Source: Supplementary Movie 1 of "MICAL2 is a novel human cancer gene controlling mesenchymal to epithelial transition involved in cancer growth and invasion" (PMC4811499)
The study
The authors measure MICAL2, an enzyme that acts on actin filaments, in human tumours, and reduce it by RNA interference in cancer cell lines to test what it does to cell shape, growth, movement and invasion.

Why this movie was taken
It belongs to a random 2D migration (chemokinesis) assay. 786-O human kidney cancer cells carrying a control plasmid (CTRL) were plated sparsely in medium with 10% FBS throughout and filmed live in a 5% CO2 chamber with a 20x phase objective. It is a single grey transmitted-light panel; no fluorescent marker is shown. The assay lasted 15 h; the file has 73 frames, but the frame interval and the time span of the file are not stated. No scale bar is visible.

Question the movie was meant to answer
How do these cells move on a flat surface, and what do their shape and edges do over time?

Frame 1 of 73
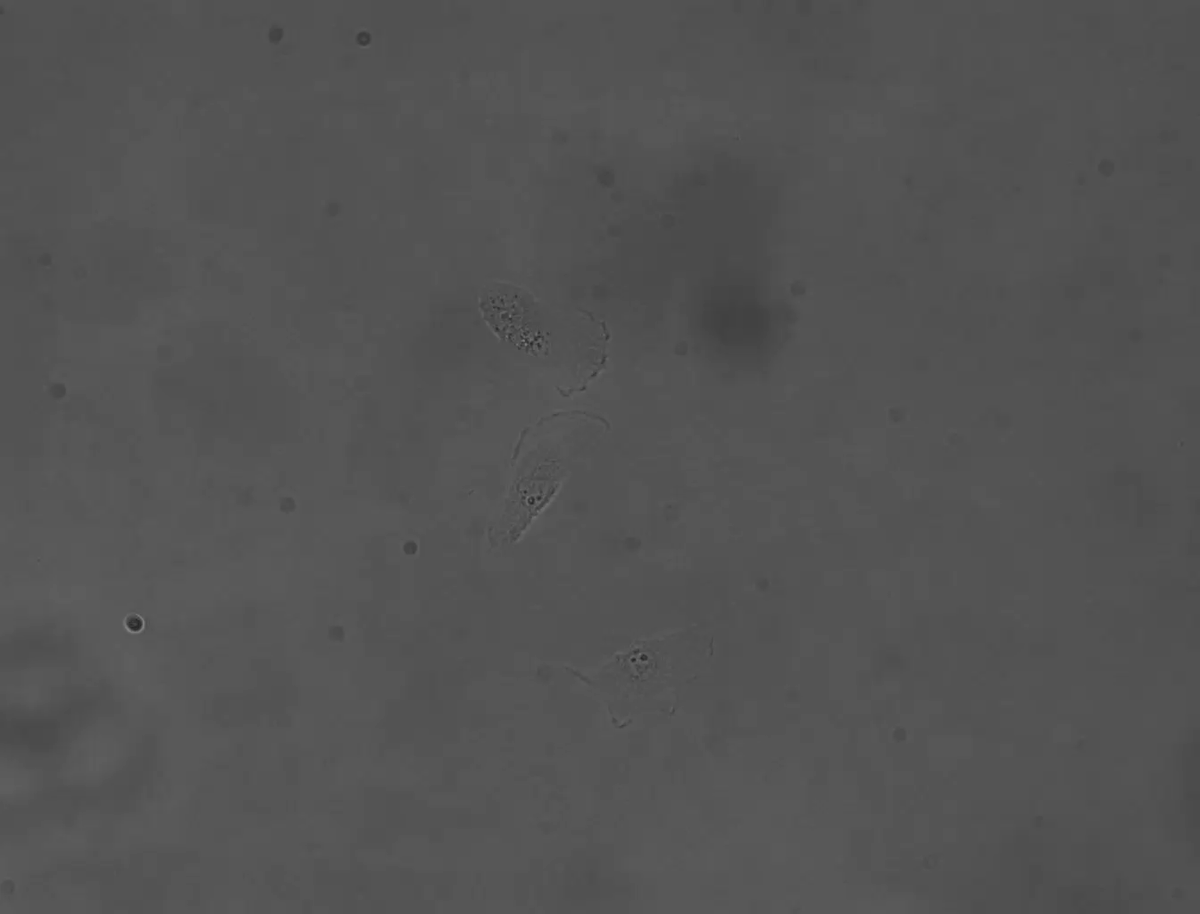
These 786-O kidney cancer cells crawl alone, each having to set up its own front and rear because serum is uniform and few neighbours touch it. In crawling cells generally, Arp2/3-branched actin pushes out a thin lamellipodium, integrin adhesions grip the substrate, and myosin II pulls the body and tail forward. MICAL2 oxidises actin, which destabilises filaments, and its action on nuclear actin promotes SRF/MRTF transcription. These control cells should retain it, so they give the baseline for persistence, shape and edge turnover against which the knock-down is judged.

Two of the three cells already look polarised. The upper cell has its granule-rich body, probably vesicles and other organelles, at one end and a wide, nearly organelle-free lamella at the other, ending in a scalloped, dark rim that is probably ruffling, where membrane and actin fold up and thicken. The middle cell spreads a smooth arched lamella toward it, with the nucleus and its nucleoli behind and a narrow tail at the far end. The lowest cell is less committed: it has several corners with short edge segments and a thin process, probably a retraction tail, on one side. Shape predicts the first two cells' headings, but one frame cannot show movement.

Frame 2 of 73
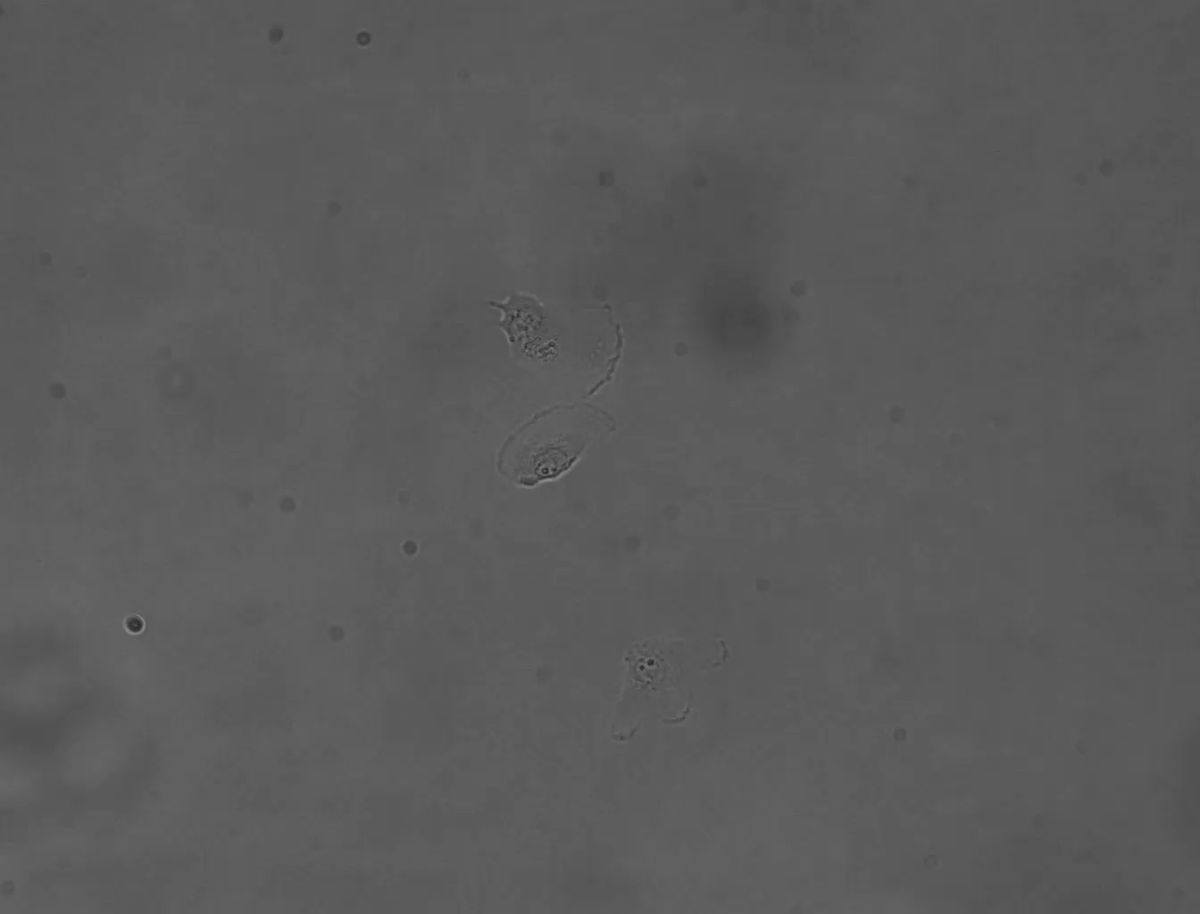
All three cells have pulled in their rears, so the polarity read from shape is now confirmed as movement. The middle cell changed most: its narrow tail is gone, its nucleus has moved forward to sit against a thick, dark rear margin, and its lamella has widened sideways into a fan. Its front gained much less ground than its rear, so this step was mainly tail release, probably by myosin II contraction and adhesion detachment, with protrusion reorganised around a broader front.

The upper cell pushed its rim forward as predicted, while its smooth rear became concave with short spikes, probably points still anchored as the membrane between them was pulled in. The lowest cell lost its long side process, supporting the retraction-tail reading, yet it keeps separate protrusions at three corners and its nucleus shifted only slightly, so no single front dominates.

The upper and middle cells' lamellae now nearly meet; contact could soon alter their headings.

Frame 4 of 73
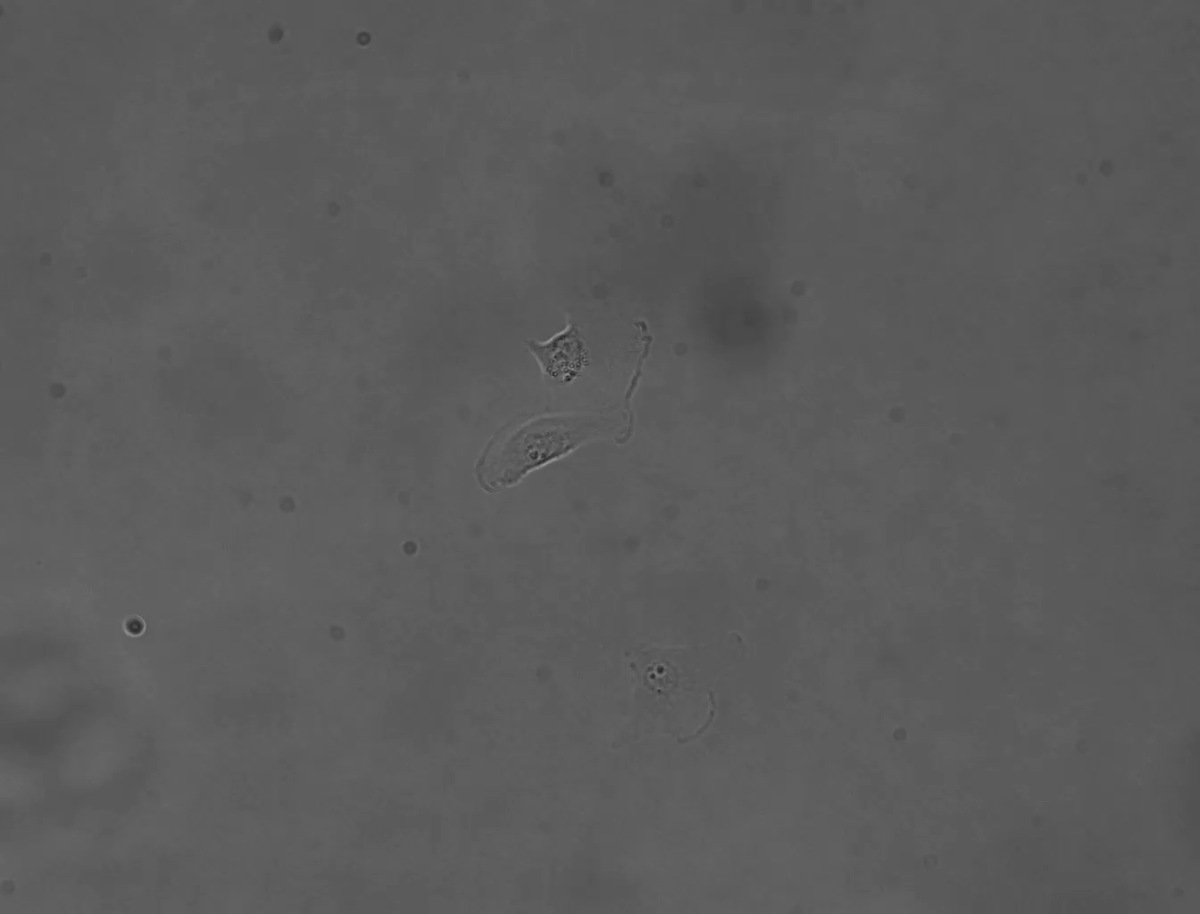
The middle cell has stopped advancing on its neighbour and redirected protrusion to its two ends. Its broad edge facing the upper cell flattened and drew back slightly, while the nucleus moved off the rear margin to the middle of a now elongated body. The thick rear corner first rounded into a knob, then spread into a thin lamella, so former rear became protrusive edge. This fits contact inhibition of locomotion, in which touching cells locally suppress Rac-driven protrusion and build new fronts elsewhere, but spontaneous repolarisation is possible, and the end beside the upper cell's rim still protrudes.

The upper cell kept its heading: its rim advanced and straightened, and its compact body followed, leaving two drawn-out rear points, probably lingering adhesions under tension.

The lowest cell is resolving its competing protrusions. One corner extended briefly and then faded, while another widened into a smooth arc and the nucleus shifted toward it; this front probably won the shared pool of actin and Rac activity.

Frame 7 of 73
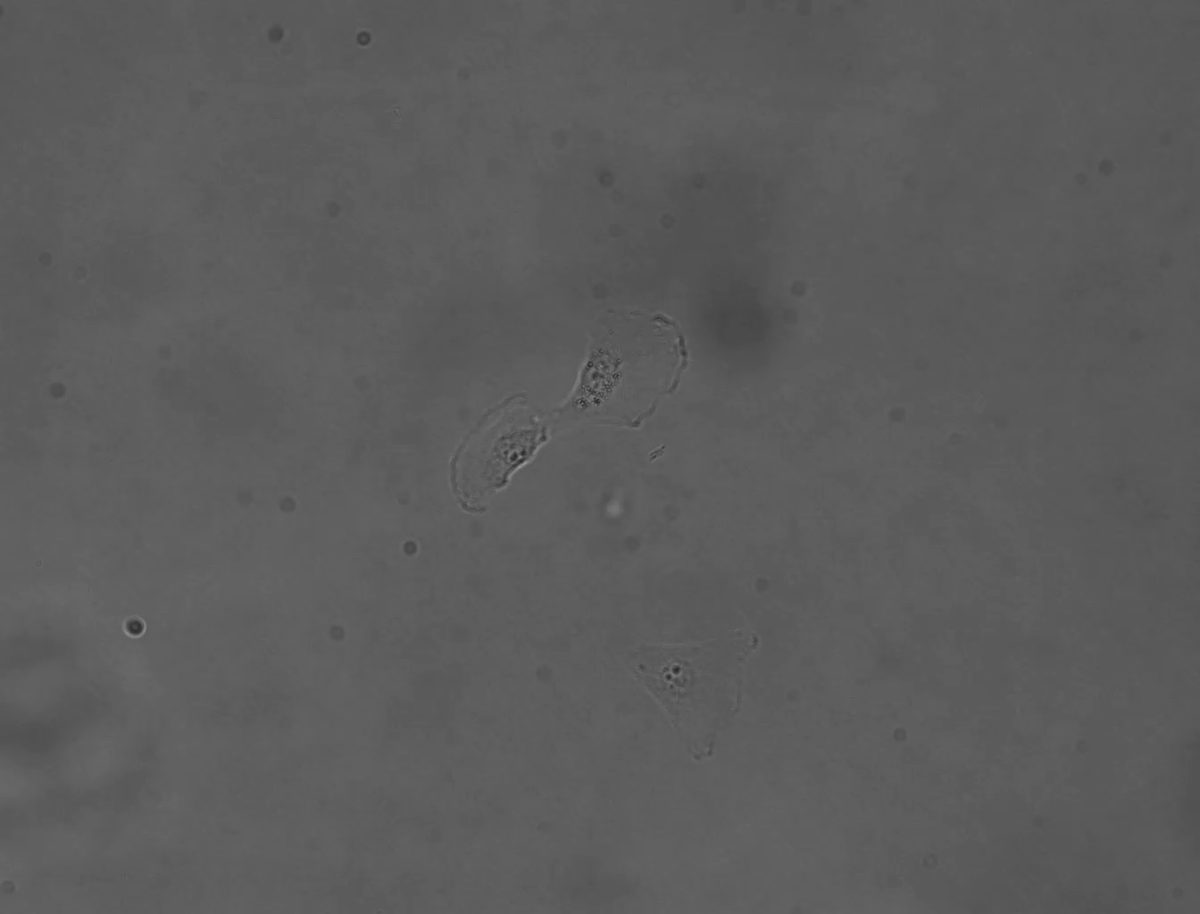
The upper and middle cells are separating after contact, each now leading with the side facing away from the other. The middle cell settled its two-ended state: its end beside the upper cell's rim thinned to a tapered tail, then was pulled in, while the opposite side spread into a broad arched lamella with the nucleus at the rear. This strengthens the contact-inhibition reading, probably with RhoA-myosin II contraction at the contact and Rac-driven Arp2/3 assembly opposite, although spontaneous tail choice remains possible.

The upper cell kept its heading. Its old rear points disappeared, its granular body elongated, and its lamella opened into a ruffled fan. A thin strand still links the two rears: probably a retraction fibre or stretched cell-cell adhesion, whose owner is unclear.

The lowest cell's front did advance, with the nucleus following, but I overstated its victory: the corner that had faded now has a ruffled tip, and the front spans two corners ahead of a straight, probably tensed, rear edge.

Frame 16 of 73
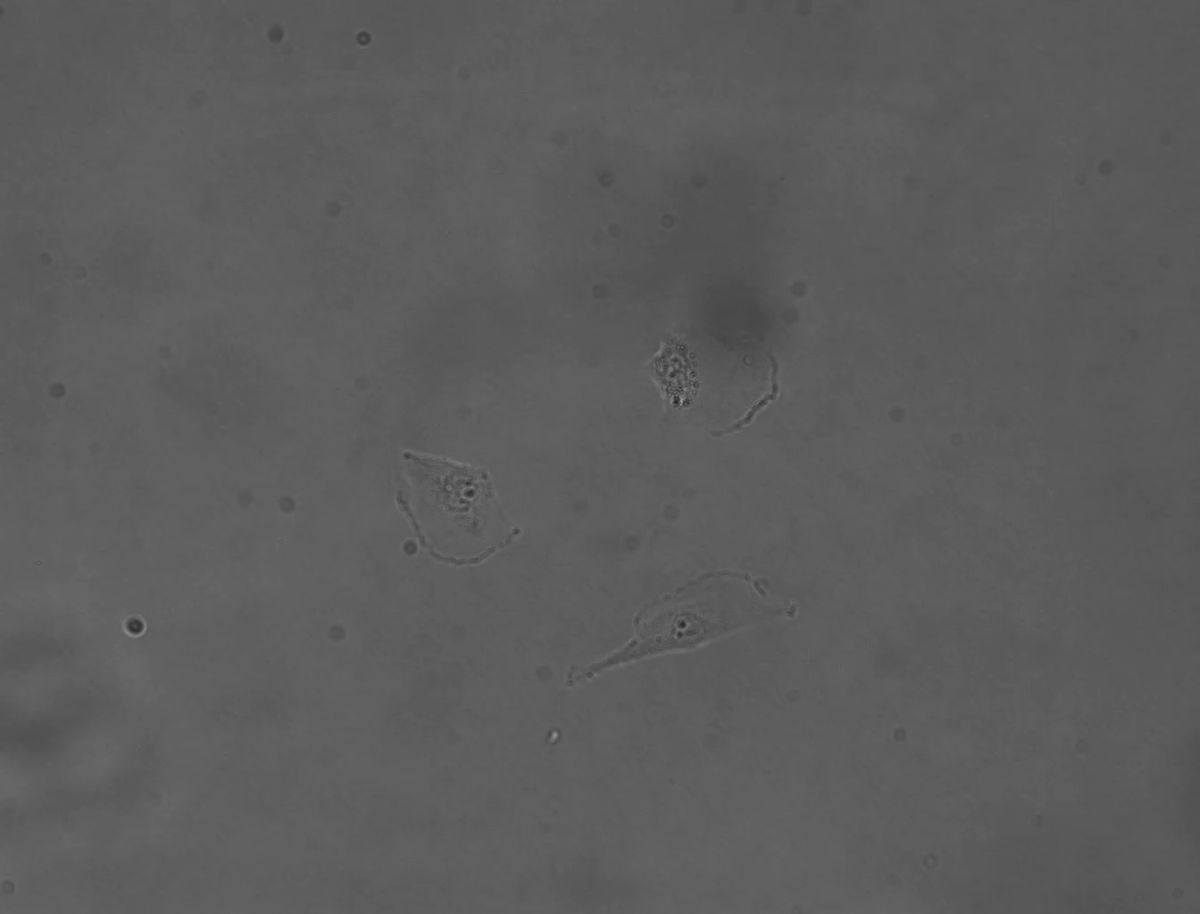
The upper and middle cells have broken their last link and moved apart. The strand belongs to the upper cell: it drew out from its granular body as a long tail, thinned to a taut cord ending beside the middle cell's nucleus, then let go. While tethered, the upper cell's body advanced at less than half the pace of its front; after release it moved about one and a half times as fast as the front, leaving a compact rear. The front's own pace hardly changed, so the tail probably restrained the body, with myosin II tension opposing the remaining adhesion, but did not slow protrusion.

The middle cell briefly re-extended an arm on its upper side, which narrowed and was withdrawn after separation. Its lamella then swung round toward the lowest cell, so its polarity persists away from the old contact but still turns.

My two-cornered front in the lowest cell did not last: one corner retracted, and a broad lamella now arches toward the other cells. Its narrow end resembles a tail, but its tip grew outward, so it is probably a second protrusion, not simply a stretched rear.

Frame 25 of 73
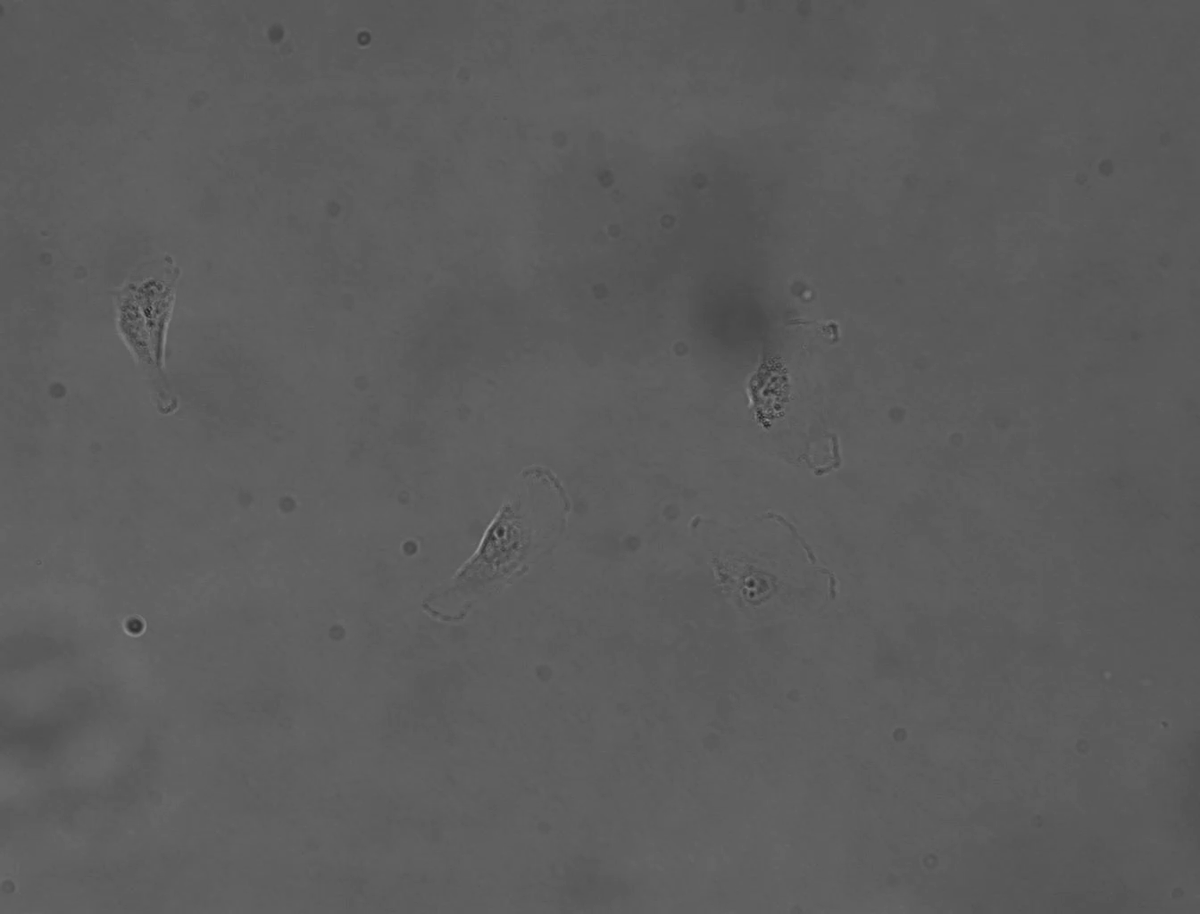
The solitary cells keep rebuilding their fronts. The middle cell swung its lamella back toward the other two, opening a fan as its opposite side narrowed into a tail; that tail end then spread a thin rim while the fan narrowed, leaving two competing ends. Its polarity therefore did not persist away from the old contact, as I wrote, so any contact inhibition was short-lived.

The lowest cell's narrow end became a true tail, whatever its origin: it thinned, then quickly shortened to a knob. The nucleus moved mostly afterward, behind a widening fan, again suggesting that rear adhesions restrained the body.

The upper cell kept its heading, but its continuous ruffled rim split into two separate corners. Actin assembly probably stalled between them, although a flat, low-contrast lamella may remain.

A fourth cell appeared as a compact, rounded cell, probably settling from suspension. It spread a rim within a few frames, then elongated with small protrusions at both ends, so adhesion and symmetry breaking are rapid here.

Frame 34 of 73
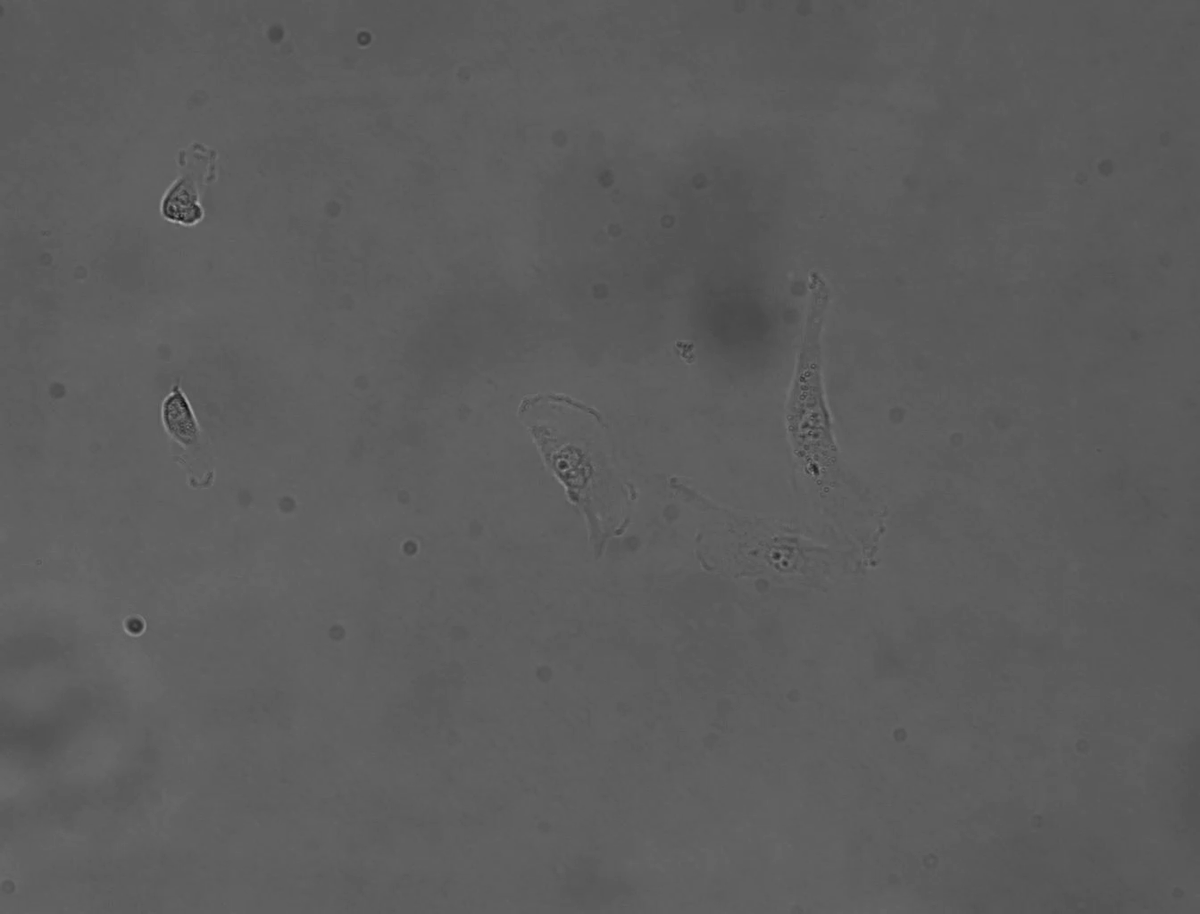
The fourth cell's territory has become two separate cells. Its two ends protruded in opposite directions, drew the granular body into two masses around a narrowing waist, then stretched that waist into a long thread that broke abruptly. Both bodies then compacted behind outward-facing lamellae, probably because tension was released. The cell had landed rounded on bare substrate, then spread before it split, so this is not a division that began here. Most likely it landed with a division already begun but unfinished, and the two daughters pulled themselves apart by traction; in other human cells, daughters left joined in suspension separate this way once they re-adhere (PMC6702736). A binucleate cell, or two cells that landed stuck together, remains possible, since no chromosome segregation is visible.

The middle cell resolved its competing ends: one withdrew, the nucleus moved forward, and a crescent lamella then turned into a front with a tail pointing toward the lowest cell.

The upper cell lost its heading as its split front became a spindle, with a long narrow arm opposite a spreading lamella. That lamella met the lowest cell, whose front there faded while its far side spread, again consistent with contact inhibition, although overlap obscures edge ownership.

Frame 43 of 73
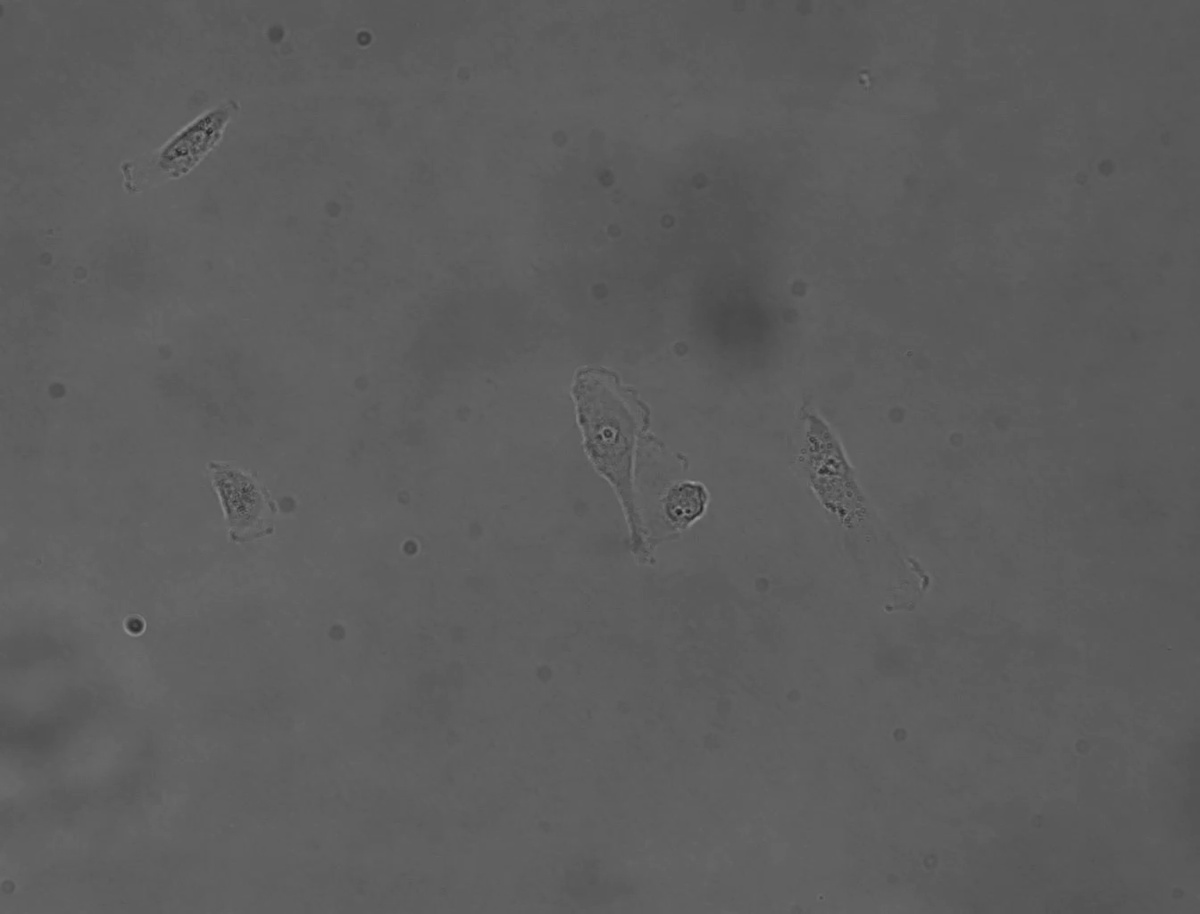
The two probable daughters are respreading and giving up the opposite headings set as they separated. The upper one swung its lamella sideways, lost it, then built a new front on nearly the opposite side and became a spindle. The lower one first moved away from its sister, then turned its front and flattened into a triangle. Both bodies became less compact, which fits spreading after separation, though it does not prove that they are daughters.

The upper cell's long arm thinned to a cord, then collapsed into the body within about two frames while its opposite lamella kept advancing, probably by gradual adhesion loss followed by contractile recoil. The granular body did not speed up at once, and a pointed rear stayed behind, so other adhesions probably still held it.

The lowest cell withdrew from the upper cell, strengthening the contact-inhibition reading there. It briefly protruded in several directions, then spread against the middle cell's persistent tail and abruptly pulled in its far side, compacting its body. Contact with a tail has not yet repelled it. Its retained lamella favours rear retraction, but early mitotic rounding remains possible.

